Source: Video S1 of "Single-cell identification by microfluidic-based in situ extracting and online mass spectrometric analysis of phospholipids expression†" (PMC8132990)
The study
The authors press a PDMS microfluidic probe onto a culture dish to enclose one adherent human cell, pass methanol over it as extraction solvent, and send the extract to a mass spectrometer to measure phosphatidylcholines. Cell lines used include MCF-7, U87, HUVEC and Caco-2.

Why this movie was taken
It records the extraction of a single cell inside the probe, as seen with the system's microscope. The match to Video S1 (extraction) rather than Video S2 (isolation) rests on file order and the look of the frames, and is not certain. It is a single-panel, greyscale-looking transmitted-light view; no fluorescent label is described. The cell line is not stated for this movie; MCF-7 is the paper's model cell for extraction, with methanol at 0.4 µL/min in that example. The paper gives the extraction compartment volume as 0.39 nL. No clock or scale bar is visible, and the frame interval and playback speed are unknown.

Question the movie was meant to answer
What happens to the enclosed cell and the surrounding channel during the extraction procedure, and when does any change occur?

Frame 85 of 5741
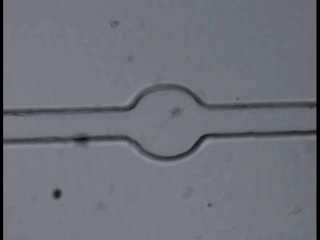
A single adherent human cell sits alone in the round compartment of the probe, walled off from its neighbours and reachable only through the two channel arms. Such a cell grips the dish through integrin-based adhesions, with an actin cytoskeleton holding its shape, and it is bounded by a bilayer rich in phosphatidylcholine, the lipid that also dominates its ER and other internal membranes. The title just before this frame names the scene as single-cell extraction by methanol. Methanol is known to dissolve these lipids while dehydrating and precipitating proteins, so the procedure is meant to strip out the membrane lipids for the mass spectrometer and would probably leave a fixed, protein-rich remnant stuck to the dish.

For now the cell appears attached and structurally intact. Its compact body, made visible by refraction and granular contents, tapers into a long, fine process toward the chamber's centre, with a hint of a shorter extension on the opposite side. That spindle form means the cell had spread and polarised before it was enclosed. It would suit a glioma line such as U87 better than typically epithelial MCF-7, but this is a guess. No blebbing or solvent front is evident, although one still frame cannot show whether the membrane is sealed, whether the cell is alive, or whether the liquid around it is medium or already methanol.

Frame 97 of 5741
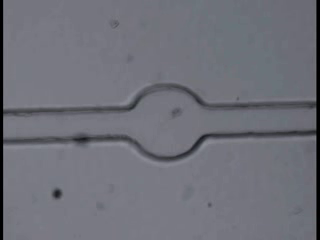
The cell shows no convincing response yet: it stays anchored at the same spot in the compartment, so its adhesions are still holding, and its body keeps roughly the same tapered outline. The long process toward the chamber's centre has faded to a trace and the shorter extension on the other side is no longer discernible, but the cell has probably not retracted them. Pulling in a process that long would need actomyosin contraction and release of adhesions, and should draw material back into a rounder, thicker body, which is not seen.

The fading comes almost at once, and objects outside the sealed compartment soften with it while the channel wall gains a second inner edge, so a small change in focus or in how the probe sits on the dish is the likelier cause. Early lipid loss, which would lower the contrast of thin processes first, cannot be excluded, but no solvent front or cell collapse supports it.

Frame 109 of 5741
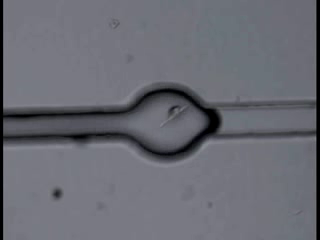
The cell has probably just been drained of its medium and exposed to air. An air plug seems to have come through one arm and filled the chamber, since the walls there now refract strongly and a thick curved meniscus bulges into the far arm, which still looks liquid-filled. Clearing the medium this way would probably keep salts and water from diluting the methanol, though a direct solvent front cannot be wholly ruled out.

The cell stayed in place as the interface swept over it, so its adhesions withstood the capillary pull. Its body, now edged by a dark crescent, probably holds a thin liquid film; evaporation could concentrate that film and draw water from the cell, but no shrinkage can be measured through the altered refraction.

A thin straight line now extends from both ends of the cell. If it is the cell's processes, they were never retracted, and early lipid loss becomes less likely; a scratch the cell lies along is also possible.

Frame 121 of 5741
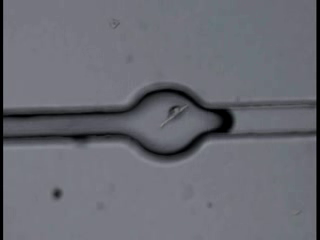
The cell is staying put while the air plug drives the remaining liquid farther out of the chamber. The meniscus has moved away from it into the outlet-side arm, with most of the advance early in this interval and little after. This direction supports displacement of liquid by air, although the liquid's identity is still unknown.

The cell's body keeps its size and dark rim, so it has probably retained a thin film and enough cytoplasm and cytoskeleton to hold its shape. There is no visible flattening or lysis. Drying would raise solute concentration around the membrane and pull water out, but any such loss is too small to see so far. Membrane integrity and survival cannot be judged.

The straight line is crisper and runs along the body's flank. Its inner end lies where the long process ended while the cell was still in liquid, and its outer part follows the shorter extension, so it is probably the same two processes, now outlined by refraction against air. The enclosed cell in the companion isolation movie has a similar spindle body with a long, fine process. A scratch or fibre beneath the cell would coincide just as well and cannot be excluded.

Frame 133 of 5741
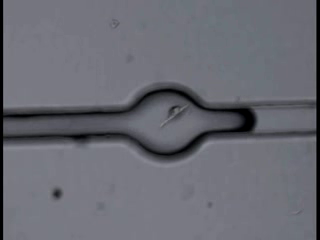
The cell again shows no visible response: its body, dark rim and place on the dish are unchanged while the air plug pushes the remaining liquid farther down the outlet-side arm. The meniscus makes its whole advance early in the interval and then holds still, as it did last time. That could be stick-slip of the contact line on the channel wall, or just a slow capture rate, so it says little about the drive pressure.

With the liquid front now well away, the cell no longer feels its capillary pull, and drying is the main remaining stress. The lack of shrinkage is reasonable: 0.39 nL of still air saturates with only about ten picograms of water, while a typical cell holds a thousand or more. Continued airflow or vapour loss into the PDMS could still dry it slowly. Whether its phospholipids are still in place depends on whether the cleared liquid was medium or methanol, which the movie does not report; membrane integrity cannot be seen either.

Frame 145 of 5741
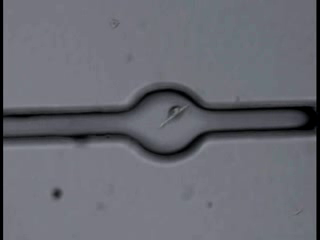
The cell is now cut off from nearly all its bulk liquid, because the air plug has swept the rest of the visible outlet-side arm and its meniscus has reached the edge of the view. The cell's body, dark rim and place on the dish are unchanged, so its attachment and protein scaffold still hold it in shape, with no visible shrinkage or collapse from drying. What liquid it keeps is probably cytoplasm plus a thin surface film. If the displaced liquid was medium, clearing it would also remove dissolved salts and serum lipoproteins, whose phosphatidylcholines could otherwise be mistaken for the cell's own. If it was methanol, it was carrying the extract away.

The meniscus again advances early and then appears to hold, after a jump nearly as long as the chamber is wide. The image keeps refreshing while it waits, so stick-slip of the contact line is likelier than a slow capture. No liquid is returning from the other arm, and whether the membrane is sealed remains unknown.

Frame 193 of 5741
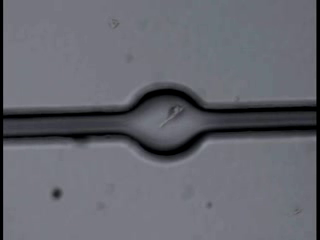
The cell shows its first visible change since the chamber was drained, as part of a change that strikes the whole channel at once. The meniscus left the view early while the cell stayed the same. Late in the interval, within about ten frames, the dark crescent became smaller and more angular, the body looked more textured, and the straight line lost much of its outer end. In the same step the dark wall bands of the chamber widened by about half, both arms did likewise, and the field around the cell dimmed. The cell stayed anchored.

So abrupt and shared a step does not look like drying of the cell, which should be gradual and confined to it. A pressure change on the air plug, perhaps as the liquid reached a different part of the outlet, could shift the liquid film lining the walls and corners and covering the cell, or flex the soft PDMS; this is a guess. A focus change is less likely, since dish marks well outside the chamber keep their contrast.

With its optics altered this way, true cell shrinkage is not established, and the line's shortening need not mean that a process retracted. The residual film could be medium or methanol. Lipid extraction is not demonstrated.

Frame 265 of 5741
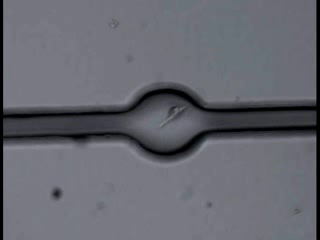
The cell appears to be settling after the last interval's abrupt change: it stays anchored, with no progressive shrinkage, lysis or detachment. Its angular body keeps about the same outline, and its crescent gradually deepens while the relief within it looks a little smoother. Rapid drying should instead have kept crumpling the cortex. An already dehydrated or methanol-fixed cell would look equally stable, so this does not show that it is alive or that its membrane is sealed.

The straight line gradually regains a little of its outer end, which argues that its earlier shortening was optical. A cell in this state would hardly be regrowing a process. The wall bands of the chamber and both arms narrow together with the cell's recovery, consistent with retained liquid or channel pressure easing back. No liquid front reaches the cell, so nothing here marks the start or end of lipid extraction.

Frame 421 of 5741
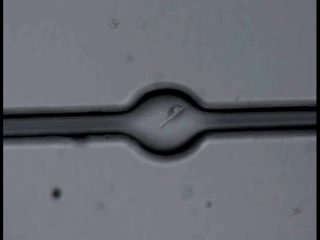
The cell remains anchored and keeps roughly its overall size, but its surface again takes on the rougher, more angular look it had smoothed out of earlier. The crescent fades most over the last third of the interval. By the end, the straight line has lost part of its outer end and the chamber and arm walls have thickened and darkened.

Because much the same pairing of changes has returned, a reversible cause inside the channel fits best: liquid retained over the cell and in the channel corners swelling again, or pressure flexing the PDMS. Steady cortical crumpling from drying should not have partly reversed in between, and the walls are already thickening while the crescent is nearly unchanged, so the cell is not leading the change. A drift in focus is less likely because marks outside the channel do not soften in step.

Liquid creeping along the corners, possibly methanol, could narrow the clear lumen in this way, but no front crosses the cell. Lipid extraction has no visible onset here, and membrane integrity remains unknown.

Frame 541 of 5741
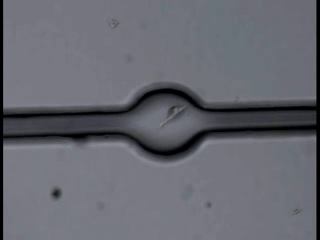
The cell shows no lasting response. It stays anchored and keeps about the same overall size, while the coarse relief of its body softens again and the straight line regains its outer end, mostly in the second half of the interval. The chamber walls first thicken a little more, then thin over the same period. Near the end the field on the cell's side of the chamber also brightens by nearly a tenth, whereas the far side does not.

This second reversal weakens slow water loss as the cause: a cortex crumpled by dehydration should not smooth out repeatedly without rehydration, and no liquid front arrives to supply water. The one-sided brightening fits retained film draining or evaporating from the wall near the cell, although a slight tilt of the probe is possible. Marks on the dish well outside the channel keep their contrast, so a focus drift is not needed.

The cell's protein scaffold and attachment are probably much as before. Without a visible solvent front or progressive loss of contrast, phospholipid extraction has no identifiable onset, and this stability cannot tell a living cell from a dried or fixed one.

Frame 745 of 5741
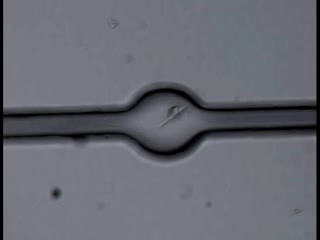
The cell did not visibly change over this longer interval: its body, its granular relief and the straight line along its flank hold nearly steady, and it stays fixed at the same spot. Its protein scaffold is therefore still in place, and the roughening and smoothing seen earlier has not clearly recurred, which gives no support to progressive drying. A cell that had already lost most of its free water would look just as stable, so viability and membrane integrity stay open.

The chamber is probably still filled with air. Methanol refracts light about as weakly as water, so bulk methanol should thin the dark walls back toward their look before draining, yet they remain thick along both arms and no meniscus appears. That does not exclude a little liquid, medium or methanol, held in the corners around an air core. No bulk solvent reaches the cell in this interval, which leaves open whether its phosphatidylcholines were removed earlier.

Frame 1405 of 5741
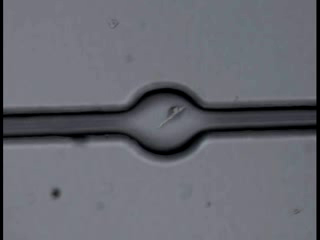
The cell did not respond visibly over this long stretch. It stays anchored and keeps its outline and size, with no blebbing, flattening or lysis. Most of the interval is a plateau; only near its end does the body look slightly coarser and more angular and the line's outer end fade, as the chamber and arm walls darken and thicken.

This is the same linked set of changes that came and went before, so its absence in my last note was only a pause. Some marks outside the sealed chamber do soften, but slowly through the plateau, so the probe or focus is probably settling. They do not follow the late, quicker change in the walls and the cell. That again favours a cause confined to the channel, such as retained film or air pressure, over either refocusing or crumpling of the cortex.

The walls look more refractive, not less, so the chamber is probably still air-filled and no bulk methanol reaches the cell here. With the frame rate unknown, this stability cannot tell a living cell from a dried, fixed one.

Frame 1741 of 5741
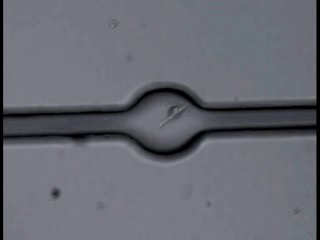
The cell still shows no lasting response. It stays anchored and holds its coarse, angular look for most of the interval. Only at the end does its relief smooth, the dark crescent become rounder again and the line regain its outer end, while the chamber and arm walls thin slightly.

This is the third time the roughening has reversed. Proteins denatured by drying or methanol would not be expected to refold a crumpled cortex this way, and no liquid front brings water to reswell it. The small mark that fades as the cell smooths lies against the channel wall, inside its halo; marks farther away do not change. The cause therefore probably lies in the channel, as retained film or pressure on the soft PDMS, rather than in focus.

The walls remain thick and dark and no meniscus appears, so the chamber is probably still air-filled and no bulk methanol reaches the cell here. Staying put in still air shows neither that the integrin adhesions hold nor that the cell is alive.

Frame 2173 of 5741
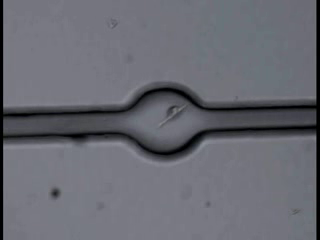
The cell was jolted along with its dish partway through this interval but did not otherwise respond. It keeps its rounded crescent, smoother relief and the line along its flank. A slight coarsening had built up, accompanied by thicker walls, and it faded as the jolt passed and over the frames that followed.

The jolt takes about twenty frames, near frame 1990. The probe, with its chamber and the dark spots it carries, jumps briefly while the cell and the mark beyond the chamber barely move. The probe then returns, and the cell and that mark together take up a position displaced by about half a pixel, under a hundredth of the chamber's width. The cell is therefore riding on its substrate while the probe and dish slip slightly past each other. It is not creeping, and nothing shows its attachment loosening. The coarse look clears at about the same moment, so a disturbance of the seal or of the retained film may have contributed.

The walls remain strongly refractive and no meniscus enters, so the chamber is probably still air-filled. Whether the cell is alive, already dried onto the dish or fixed remains open.

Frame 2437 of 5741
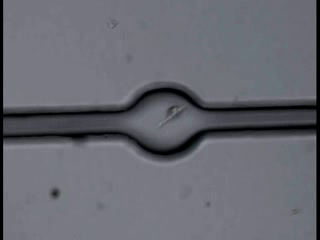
The cell shows no lasting response. It stays in place with the same outline, and there is no blebbing, lysis or progressive flattening, so its protein scaffold still holds. Its relief wavers mildly and ends slightly coarser, with the outer end of the flanking line a little fainter as the chamber and arm walls thicken. This resembles a weak return of the earlier reversible changes. Marks away from the channel do not soften with it, so a small shift of retained film or channel pressure remains likelier than new water loss from the cortex.

The cell drifts a fraction of a pixel further, but this time the probe and the outside marks move with it, so it is not shifting relative to the chamber. The arms show no meniscus or solvent front, and their walls remain strongly refractive, as expected if the chamber is still full of air. No bulk methanol reaches the cell here, though whether its membrane is sealed or it is already dried or fixed in place cannot be seen.

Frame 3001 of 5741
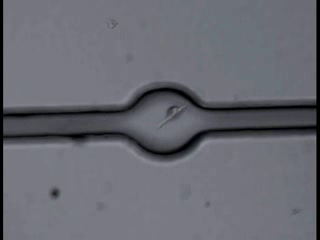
The cell again shows no lasting response: it stays in place and keeps its outline, with no swelling, blebbing, lysis or flattening, so its protein scaffold still holds. Its slight coarseness persists, then eases. Late in the interval the body looks a little smoother and the outer end of the flanking line clearer, while the chamber and arm walls thin. That repeats the earlier reversible pattern. Marks away from the channel do not take part, so retained film or channel pressure remains a likelier cause than refocusing, and also likelier than rehydration of the cortex, for which no water source is visible.

The wall thinning alone should not be read as methanol arriving. The walls stay far darker than before draining, and no meniscus crosses the chamber, so it is probably still air-filled. This stability cannot show whether the cell's membranes still hold their phosphatidylcholine, whether they are sealed, or whether the cell is alive.

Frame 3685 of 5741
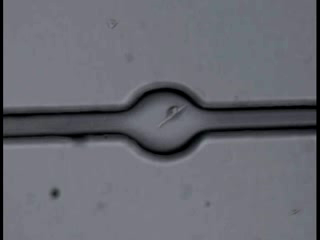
The cell did not visibly respond over this interval. It stays fixed in place with the same body, crescent and flanking line, and its slight changes in relief are no larger than the wavering seen before. Its protein scaffold therefore still holds, but a dried or fixed cell would look just as stable.

The paper's example flow of 0.4 µL/min would fill a 0.39 nL compartment in about 0.06 seconds. If that rate applies here, methanol should arrive as an abrupt sweep of liquid, with the walls quickly losing their strong refraction, not as a slow drift. The walls stay thick and dark throughout and no meniscus appears, so the chamber is probably still air-filled. A very brief passage of solvent between the sampled frames could be missed, but it would have had to leave both the cell and the chamber looking unchanged. At that rate the liquid present before the sweep could equally have been methanol that had already done its work.

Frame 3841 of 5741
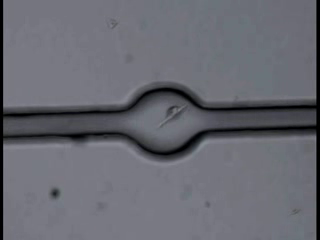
The cell did not visibly respond over this interval: its body, dark crescent and the line along its flank stay as they were, with only the slight wavering in relief seen before. The walls keep their strong refraction and no meniscus enters either arm, so the chamber is probably still air-filled and no bulk solvent reaches the cell.

I have been reading the cell's fixed position as a sign that its attachment holds, but that is too strong. Once the liquid front has passed, still or slowly moving air exerts almost no drag on a cell, so nothing here tests its integrin attachments. A partly dried cell could also stick through its adsorbed proteins alone. The real test of its anchorage so far was the interface sweeping over it. If the cell had already been in methanol by then, precipitated protein rather than living adhesions would have held it, since methanol often fixes cells in place.

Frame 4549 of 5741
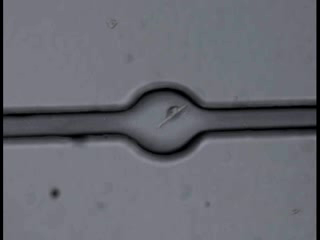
The cell keeps its form over this interval, with the same rounded crescent, granular relief and flanking line, although the crescent may be just beginning to pale. The change is only a few percent, close to its usual wavering, and the walls do not change with it. The chamber and arm walls stay strongly refractive and no meniscus enters, so the chamber is probably still air-filled.

A long wait in air need not cost the cell any phosphatidylcholines it still has. These lipids are not volatile, so drying would remove water but leave them in or on the cell remnant, still available to methanol. Their arrangement is less secure: bilayers are known to depend on surrounding water, and dehydration can make membranes fuse or leak. That would happen below the resolution here, so a nearly unchanged outline cannot show that the membrane is still sealed or the cell alive.

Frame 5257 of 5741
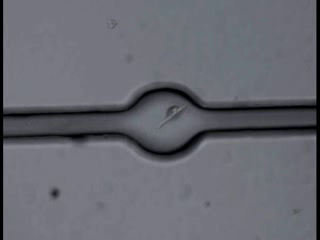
The cell's crescent is slowly paling, while its outline, relief and flanking line keep their form. The loss is slight, about three percent over this interval. Unlike the earlier wavering it runs steadily one way, and neither the walls nor marks on the dish change with it. Gradual drying of a surface film, or of the cell itself, would weaken refraction at the cell's edge like this, but slow optical drift confined to that height cannot be excluded. Bulk methanol arriving at a cell that still held water should act far faster, pulling out water and precipitating protein, and no such step is seen. The chamber and arm walls stay dark and no meniscus enters, so the chamber is probably still air-filled.

The movie is titled as methanol extraction, and the one bulk liquid seen around the cell was cleared at the start. Either the extraction was already done when air swept that liquid away, or it relies on solvent that has not been recognisable since. The isolation companion looks quite different: its channel stays liquid-filled and its cell is finally carried off by the liquid. This cell's viability and membrane integrity remain unknown.

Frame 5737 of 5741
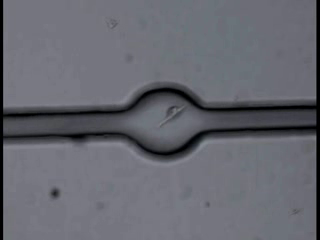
The cell's crescent keeps paling through this last interval, a little faster than before, so that it ends distinctly greyer while its outline and flanking line hold. The walls and the marks on the dish stay as they were, so the change probably belongs to the cell or the film on it: slow thinning or drying is the simplest reading, though unproven. No meniscus enters either arm, and the walls stay strongly refractive, so it ends the movie in a chamber that is probably still full of air.

The one abrupt event at the cell with a recognisable front remains the early sweep that cleared liquid from around it. A methanol front is an unlikely cause: methanol mixes with water and so should not hold a sharp curved meniscus against medium, and it would not darken the walls.

Where the phosphatidylcholines now are depends on what that cleared liquid was. If it was medium, they are probably still there. If it was methanol already carrying the extract, which the movie's title makes plausible, the air was pushing lipids out, and the lasting body would be a precipitated protein remnant. The outline alone cannot decide between these.

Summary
An adherent cell grips the dish through integrin adhesions, and its phosphatidylcholine-rich membranes enclose a protein scaffold. The movie's title card names it single-cell extraction by methanol, which would be expected to dissolve the lipids and leave precipitated protein behind. In this method the probe is sealed onto the cell and methanol is introduced to extract membrane and intracellular phospholipids (PMC10658044). At frames 85–97 the cell sits, apparently intact, in a liquid-filled chamber. Between frames 101 and 109 an air plug probably clears that liquid. Its meniscus sweeps past the cell, reaches the edge of the view by frame 145 and is gone by frame 193. The cell stays in place, and its body becomes sharply outlined, probably because it now refracts against air or a thin film.

Between frames 181 and 191 the walls of the chamber and both arms darken together in one step, and the cell's relief roughens. Cell and walls then rise and fall together, rougher near frames 193, 421–441, 1405–1640 and 1900 and smoother near 310, 820, 1280 and 1790. Marks away from the channel do not follow, so the cause probably lies in the channel, as retained liquid film or air pressure, rather than in focus or repeated dehydration. From about frame 4200 the cell's crescent alone pales slowly, by about an eighth. There is no swelling, lysis or detachment. The chamber probably remains air-filled to the end, with viability unknown.

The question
The movie answers this partly. The channel's change is clear: liquid gives way, probably to air, between frames 101 and 109, and the front leaves the view between frames 145 and 193. A second abrupt change follows at 181–191 without any visible front. Frames 85, 145 and 193 show these best. The cell changes in appearance with both but stays attached, and comparing frames 3841 and 5737 shows the later slow paling of its crescent.

Lipid loss is not shown. No solvent front is recognisable, phosphatidylcholines are invisible in transmitted light, and the cleared liquid could have been medium or methanol extract. The movie is the extraction video, yet it cannot time extraction, which may have been complete before the air arrived. Real times are unknown.

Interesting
First, the cell keeps its outline long after air exposure while its crescent pales late. It may be slowly losing water or a surface film, or it may be a dried or methanol-fixed remnant. I am confident of the stable outline, moderately confident of the paling, and unsure of the cause. Viability and membrane-integrity dyes before and after draining, followed by rewetting, would test this.

Second, a straight line along the cell's flank, faint in liquid, becomes crisp in air. It ends where the cell's process ended at the start, and the cell in the companion isolation movie has a similar spindle form, so a pair of processes is the likelier reading; a dish scratch or fibre remains possible. Actin and membrane staining, with imaging of the bare dish afterward, would separate them.

Third, near frame 1990 the probe jolts and the cell ends displaced by about half a pixel together with a mark on the dish. It is riding on the dish, so this is not evidence of migration. The anchorage contrasts with the isolation movie, where the channel stays liquid-filled and the cell suddenly leaves its place. Imaging paxillin during the sweep would show whether focal adhesions, rather than adsorbed or precipitated protein, hold this cell.

